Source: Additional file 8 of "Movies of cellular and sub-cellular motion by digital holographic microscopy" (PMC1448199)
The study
The authors record off-axis digital holograms of living cells and microbes with a pulsed 532 nm laser and a CCD camera, then calculate amplitude and phase images from each hologram, choosing the focus numerically afterwards.

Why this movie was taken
It belongs to a higher-magnification set (hologram, amplitude, wrapped phase, unwrapped phase) of one living, unstained paramecium, slowed with methylcellulose to keep it in the field. This is the unwrapped phase version: 2π jumps have been removed by software. There is no fluorescent marker; colour shows the phase of the transmitted light, which depends on optical path length (thickness and refractive index). The colour bar runs from 0 (blue) to 30 (dark red); its unit is not printed, probably radians. Single panel, 12 frames, image area stated as 80 × 80 µm. Laser and camera were triggered at 20 Hz, but the interval between these frames is not stated. Species and strain are not given.

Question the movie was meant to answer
Can phase imaging follow structures inside a living paramecium over time, and what, if anything, changes in the cell from frame to frame?

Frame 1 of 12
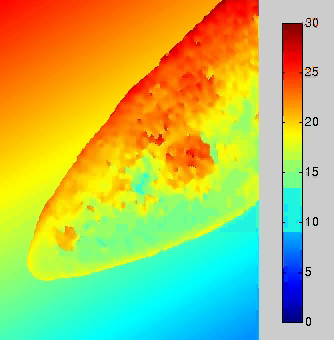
A paramecium is a single ciliated cell enclosed by a stiff, cilia-bearing pellicle. Inside, cytoplasm circulates and carries food vacuoles, where prey is digested. A large macronucleus runs most gene expression, and contractile vacuoles near the surface fill with water and expel it, offsetting osmotic inflow. Protein-rich or crystalline contents delay light more than watery ones, so phase can reveal these parts without a stain. Methylcellulose slows swimming, and the series tests whether internal structures can be followed while the cell lives.

Here one tapered end lies in view, with an intact outline and no blebbing or rupture, as expected of a healthy pellicle. Its cytoplasm is granular and uneven. A rounded body has higher phase than its surroundings and is probably a large food vacuole, though part of the macronucleus is possible. It is about 10 µm across if the stated 80 µm is the width of the full square field, of which this panel shows only part. Beside it, a low-phase patch may be watery, perhaps a contractile vacuole, but one frame cannot show a filling cycle. A smaller high-phase inclusion near the tip could be a food vacuole or crystals. The jagged steps of about 6 could be leftover 2π unwrapping errors. The smooth slope outside the cell looks like a fitted plane, since the companion wrapped-phase recording has a grainy background. Absolute values therefore don't give thickness, and the outline is partly set by processing. Neither swimming nor streaming can be judged yet.

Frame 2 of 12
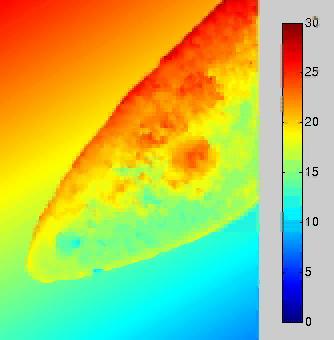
The paramecium holds its position and shape while its contents shift slightly inside. The pellicle outline nearly overlays the previous frame, with a displacement of only about 0.4 µm, so swimming contributes little and the methylcellulose is probably restraining the cell. The large, rounded high-phase body stays in place, which supports a real organelle, food vacuole or macronucleus, but its highest-phase area contracts toward a smooth core, from roughly 8 to 6 µm across. Some of that is unwrapping at its edge. Between it and the tip, the granular cytoplasm and low-phase patch are rearranged. Cytoplasmic streaming could contribute, but the largest changes are close to 2π, and no single granule can be followed with confidence.

The inclusion near the tip, about 4–5 µm across, drops from about 21 to 14 without moving. In the companion wrapped-phase recording of the same cell the phase there hardly changes, so this is a change in unwrapping and not loss of material. It neither supports nor rules out a food vacuole, crystal or watery compartment.

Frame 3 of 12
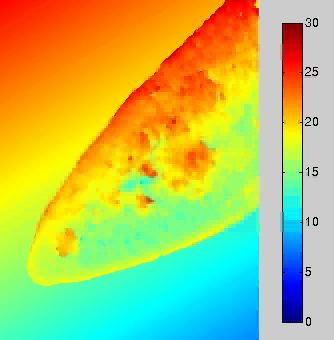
The paramecium stays anchored and intact while most of its apparent internal change is optical. The outline shifts by about half a micrometre at most, more like slow drift or weak ciliary push against methylcellulose than swimming. The large high-phase body remains in place with its dense core, although the high-phase area around the core is again a little smaller.

The inclusion near the tip returns from about 14 to about 20 without leaving its position. A vacuole that emptied and refilled would not be expected to jump by almost exactly 2π each way, and the underlying wrapped phase stays constant, so its content remains undecided. Its persistence does suggest a real structure with steep optical edges, such as a crystal, food vacuole or contractile vacuole.

In the central cytoplasm, the low-phase patch has changed shape and compact high-phase spots now flank it. The spots and the patch each differ from the previous frame by about 2π while the wrapped phase at the same places changes by only about 0.1–0.3, so they are best read as unwrapping steps. They give no evidence that streaming brought granules in or that a vacuole filled.

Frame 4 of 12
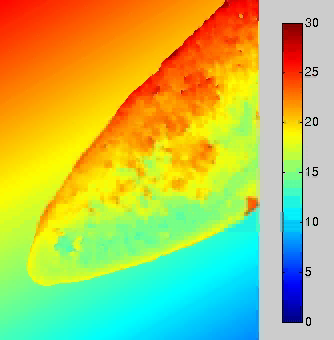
The large rounded body loses much of its optical density while the cell around it stays put. Its core falls from about 24 to 22, and the area of high phase halves to a weaker patch lying about 1.5 µm farther from the tip. This is far less than 2π, and in the companion wrapped-phase recording, where several holograms lie between these two frames, the same loss is gradual. It is therefore probably a real change in what lies in the light path. A food vacuole or other refractile body may be turning, moving aside, or leaving the plane in focus; digestion or loss of its contents cannot be told apart from these. The neighbouring high-phase region toward the upper margin does not change, so a drift of the whole phase scale is not the cause. The pellicle outline is almost superimposed on the last frame, so the cilia are producing no visible net movement.

In the central cytoplasm, the compact high-phase spots fade and the low-phase patch rises, each by about 2π and without tracks, so neither streaming nor expulsion of water is demonstrated. The inclusion near the tip falls again to about 14, another unwrapping flip, as is probably the abrupt high patch at the cell margin, where the image ends. Finer cytoplasmic texture still changes, but no direction can be traced.

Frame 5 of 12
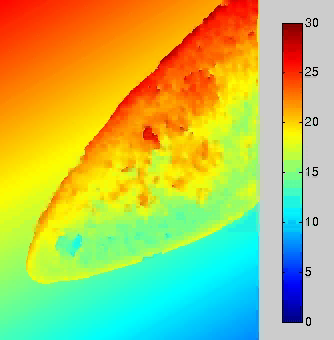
The paramecium remains held in place with its pellicle intact. Its outline shifts by no more than about half a micrometre, and small notches along the margin look like reconstruction steps, not local bending of the stiff cortex.

The large rounded body fades slightly further, its core near 21.4, and is more broken up, continuing the loss seen last time. The neighbouring high-phase region keeps its place and value, so it is the better candidate for a lasting organelle such as the macronucleus, though nothing here identifies it.

In the central cytoplasm, a compact patch about 3 µm across rises from roughly 22 to 27 where a weaker spot already lay. A dense granule rotating or streaming into the light path would change the wrapped phase too, but that stays nearly constant there, and no approach track is visible. Unwrapping is the likely cause.

Part of the inclusion near the tip drops by about 6, while the high patch at the cut-off margin vanishes by a similar step. Both fit further 2π flips; neither shows a vacuole filling or expelling water.

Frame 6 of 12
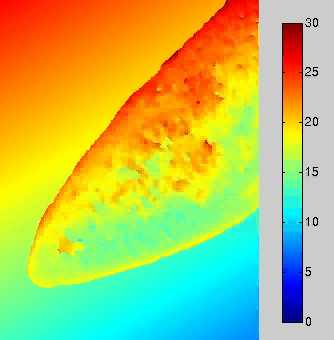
The paramecium drifts as one piece, by roughly 0.4–0.9 µm sideways, probably through weak ciliary push or slow flow in the methylcellulose. Its tip and both margins shift together without bending, and its contents move with them. The small notches along the margin have partly smoothed out, which supports reading them as reconstruction steps and not cortical movement.

The rounded body stays in place within the cell and no longer fades. In P. bursaria, microtubule-based streaming carries granules around the cell in a constant direction (PMC2131778), so staying put could mean a relatively fixed organelle. However, the companion recording indicates that this frame follows the last by a single hologram, so even a moving vacuole might look still.

The compact patch seen last time has gone, leaving cytoplasm at about 21 with no track away from it and little change in the wrapped phase. Unwrapping explains it better than a granule streaming or rotating out of view. A small high-phase spot appears about 12 µm away over an existing weaker one, with nothing linking the two. The inclusion near the tip returns from about 14 to 20, again close to 2π, so no vacuole filling is shown.

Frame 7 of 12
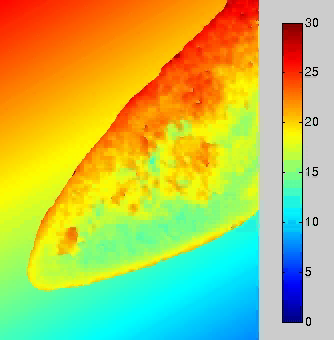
The paramecium continues to drift as one stiff body: its tip and both margins move about 0.5–0.8 µm in the same sideways direction as before, so slow flow or weak ciliary push remains likely. The companion recording indicates that several holograms were skipped here, the longest gap so far, yet the two high-phase regions still lie where the cell's own shift would put them, although their internal texture changes again. That argues against fast streaming carrying either of them across the cell.

A small paired inclusion in the cytoplasm between them and the tip also persists and becomes slightly more compact. It is a better candidate for a real granule or small vacuole than the spots that vanish in one frame.

The inclusion near the tip seems to extend inward by one or two micrometres, as a low spot at its border is replaced by phase near 23. The step is close to 2π and the wrapped phase there changes by only about 0.2, so this is an unwrapping flip, not movement of its contents. In the central cytoplasm, one patch drops by nearly 2π with no change in wrapped phase, while a narrow low strip sharpens nearby. Neither shows the steady growth and collapse expected of a contractile vacuole.

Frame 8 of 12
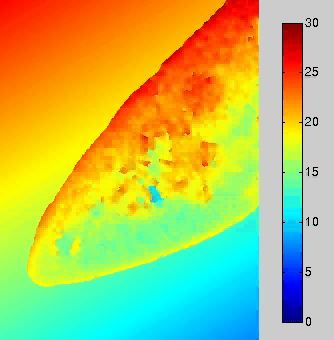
The paramecium stays held and intact, and now shifts back as one piece. Its lower margin and the underside of the tip move inward, while the opposite margin moves outward by a similar amount, about 0.3–0.9 µm. That is a small reversal of the earlier sideways drift, as weak ciliary push or slow flow would give; contraction would bring both margins inward and is not shown. The rim also becomes thinner and lower in phase, so edge reconstruction may exaggerate the step.

The two high-phase regions keep their places. The small paired inclusion also persists with altered edges, strengthening the case for real granules or small vacuoles.

Close by, a patch about 3 µm across falls abruptly from about 17 to 11. A watery vacuole could lower phase, but this sharp-edged, near-2π drop, with no visible growth beforehand and little change in wrapped phase, fits an unwrapping error. The inclusion near the tip falls from about 22 to 15, leaving a narrow strip near 18. Its wrapped phase is unchanged, so its content stayed the same.

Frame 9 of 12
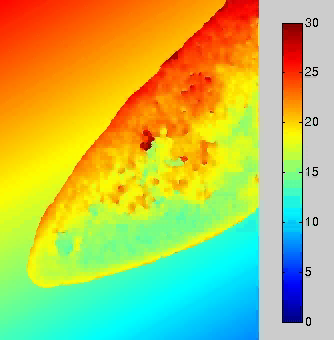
The paramecium stays held, with no sign of swimming. Its margins and contents all lie within about 0.2 µm of where they were, too little to read as drift, rocking or cortical contraction, although the rim thickens slightly again.

The two high-phase regions and the small granule-like spots toward the tip keep their places, supporting lasting contents. The sharp low patch near those spots returns from about 11 to 18, again near 2π, without gradual refilling and with no change in wrapped phase, so a watery vacuole is not needed to explain it.

In the central cytoplasm, an existing spot rises from about 22 to 29. A dense granule or crystal arriving there should alter the wrapped phase, which changes by less than 0.2, so this is unwrapping and not streaming. A similar abrupt jump at the upper margin probably has the same cause. The inclusion near the tip stays between 14 and 15 and looks more compact and rounded, consistent with a real structure of undecided content.

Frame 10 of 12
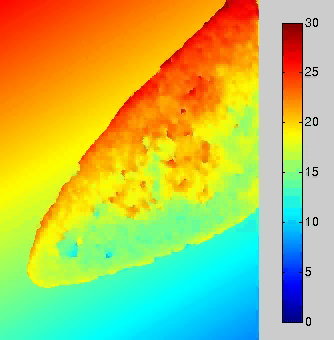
The paramecium slips sideways by about 0.4 µm as one piece, carrying its contents with it. The outline hardly shows this, but in the companion recording both rims, the high-phase regions, the tip inclusion and the central cytoplasm all shift by the same small amount. The narrow low-phase strip in the central cytoplasm changes shape and lies a little farther from the tip; cell movement and unwrapping can account for much of that, so cyclosis, the circulation of cytoplasm, is not shown. Some granule-like spots persist; others vanish or appear elsewhere, so not all of that group are lasting contents.

The compact spot at 29 is gone, leaving cytoplasm near 18–22. No track leads away and part of the drop exceeds 2π, so unwrapping plus local texture change fits better than a granule leaving. The inclusion near the tip persists, with a lower corner near 12. A new spot about 1.5 µm across beside it is also near 12, which might suggest a watery vesicle, but the wrapped phase there is slightly above its surroundings, so another unwrapping error is likelier. The lower rim thins and notches again, an unstable edge reconstruction and not contraction.

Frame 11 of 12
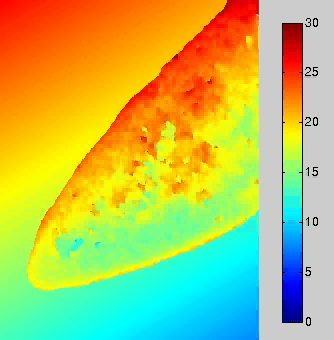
The paramecium stays nearly in place, although its drawn outline steps sideways: the lower margin and the underside of its tip lie about 0.7 µm farther out and the opposite margin is displaced inward. The companion recording shows both rims and the contents within about 0.2 µm of their former positions, so most of this is a change in edge reconstruction, with the lower rim thicker again. Swelling or contraction is not shown.

The two high-phase regions stay with the cell, but the cytoplasm nearer the tip rearranges. The small low spot beside the tip inclusion is gone from its place, and a weaker one lies about 2 µm away, toward the upper margin. Cyclosis could carry a vesicle that far, but the first spot was probably an unwrapping error, so disappearance and replacement are likelier. In the central cytoplasm, the low-phase patch lengthens because a sharp-edged area drops by nearly 2π while its wrapped phase stays the same, so no vacuole is filling. Finer texture there also changes more than in the clear band along the lower margin, a hint of small-scale internal movement without a traceable direction.

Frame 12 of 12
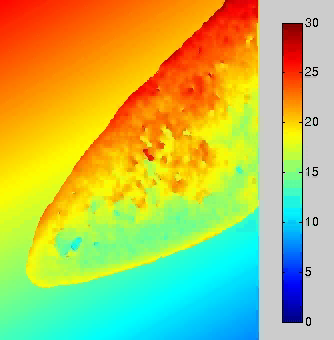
The paramecium rocks back in its viscous medium as a stiff body. Its lower margin and the underside of its tip move inward while the opposite margin moves outward by a similar amount, roughly 0.4–0.7 µm, and its contents move with them. Weak ciliary push or slow flow could do this; contraction is not needed.

The two high-phase regions and the tip inclusion persist, although the rounded body remains faint, as it has been since frame 5. The small spot beside that inclusion stays put and fades, which gives no support to cyclosis carrying a vesicle.

In the central cytoplasm, the long low-phase patch breaks up and a high spot lies about 3 µm farther from the upper margin than the one seen last time. The new spot appears by nearly 2π with almost no change in wrapped phase, so it is an unwrapping step and not a granule carried there by streaming.

Over the series, phase imaging follows the cell outline and larger contents, and catches the early fading of the rounded body, but shows no contractile-vacuole cycle or traceable streaming path.

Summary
A paramecium keeps its shape with a stiff pellicle, swims with cilia, circulates its cytoplasm and expels excess water through contractile vacuoles. Here one tapered end stays intact throughout, held in methylcellulose. From frames 1 to 7 the whole end drifts sideways by about 1–2 µm: the lower margin moves outward and the upper margin inward, by amounts that simple translation explains, so no roll is needed. Small back-and-forth shifts follow in frames 8–12; ciliary push or slow flow could cause them. Sizes assume that the stated 80 µm is the width of the full square field, of which this panel is a part.

Inside, the clearest real change is in the large rounded body. It is about 10 µm across in frame 1, its highest-phase area shrinks through frames 2 and 3, and its core falls from about 24 to 21.5 between frames 3 and 5, then stays there. The fall is less than 2π and is gradual in the companion wrapped-phase recording, so it is probably not an unwrapping error. A second high-phase region and the tip inclusion do not fade. Most abrupt changes in the central cytoplasm are about 2π, with little change in wrapped phase, as in the spot bright in frame 9. No vacuole filling cycle, swimming or contraction is shown.

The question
Partly. Phase imaging follows the outline, the tip inclusion and the larger contents (compare frames 1, 4, 7, 9 and 12), so lasting structures can be located in an unstained living cell, and it records the fading of one of them. It does not identify them or follow small granules. The tip inclusion switches between about 20 and 14 in frames 1–8, but its wrapped phase stays nearly constant, so those switches are processing and not physiology.

The frames match unevenly spaced holograms in the companion recording: 1, 5, 6, 10, 11, 12, 20, 21, 23, 26, 31 and 33. Frame-to-frame changes therefore cannot be read as equal time steps. If each hologram is one 20 Hz laser pulse, the series lasts about 1.6 s, probably shorter than a contractile-vacuole cycle, and the body fades mostly within about 0.2 s. The true rate is not stated.

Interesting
1. The rounded body fades while its neighbours do not. A food vacuole or other refractile body may turn, move aside or leave the plane in focus; a real loss of material that fast seems less likely. I am fairly confident of the fading, but not of its cause. Refocusing the same holograms through depth, with labelled food, would separate these.

2. The fine pattern of the central cytoplasm changes more than that of the clear band along the lower margin. Over 30 holograms, with cell movement allowed for, its similarity to itself falls from 0.82 to 0.45, against 0.92 to 0.76 in the band. That suggests small-scale internal motion, perhaps granules jostling or streaming at several depths, but no common direction was found. In P. bursaria streaming is microtubule-based and runs in a constant direction (PMC2131778). Microtubule inhibition would test whether this motion is streaming. The band could be cortical cytoplasm or a thinner region; DIC of the same cell would help.

3. The tip inclusion stays in place with nearly constant wrapped phase through most of the series. It could contain crystals, which gather at the posterior end in alga-free P. bursaria, although P. multimicronucleatum had few (PMC11246328), or be a vacuole. I am confident it persists, but not of its content. Polarised light would test for crystals, and two-wavelength holography would remove much of the 2π ambiguity.

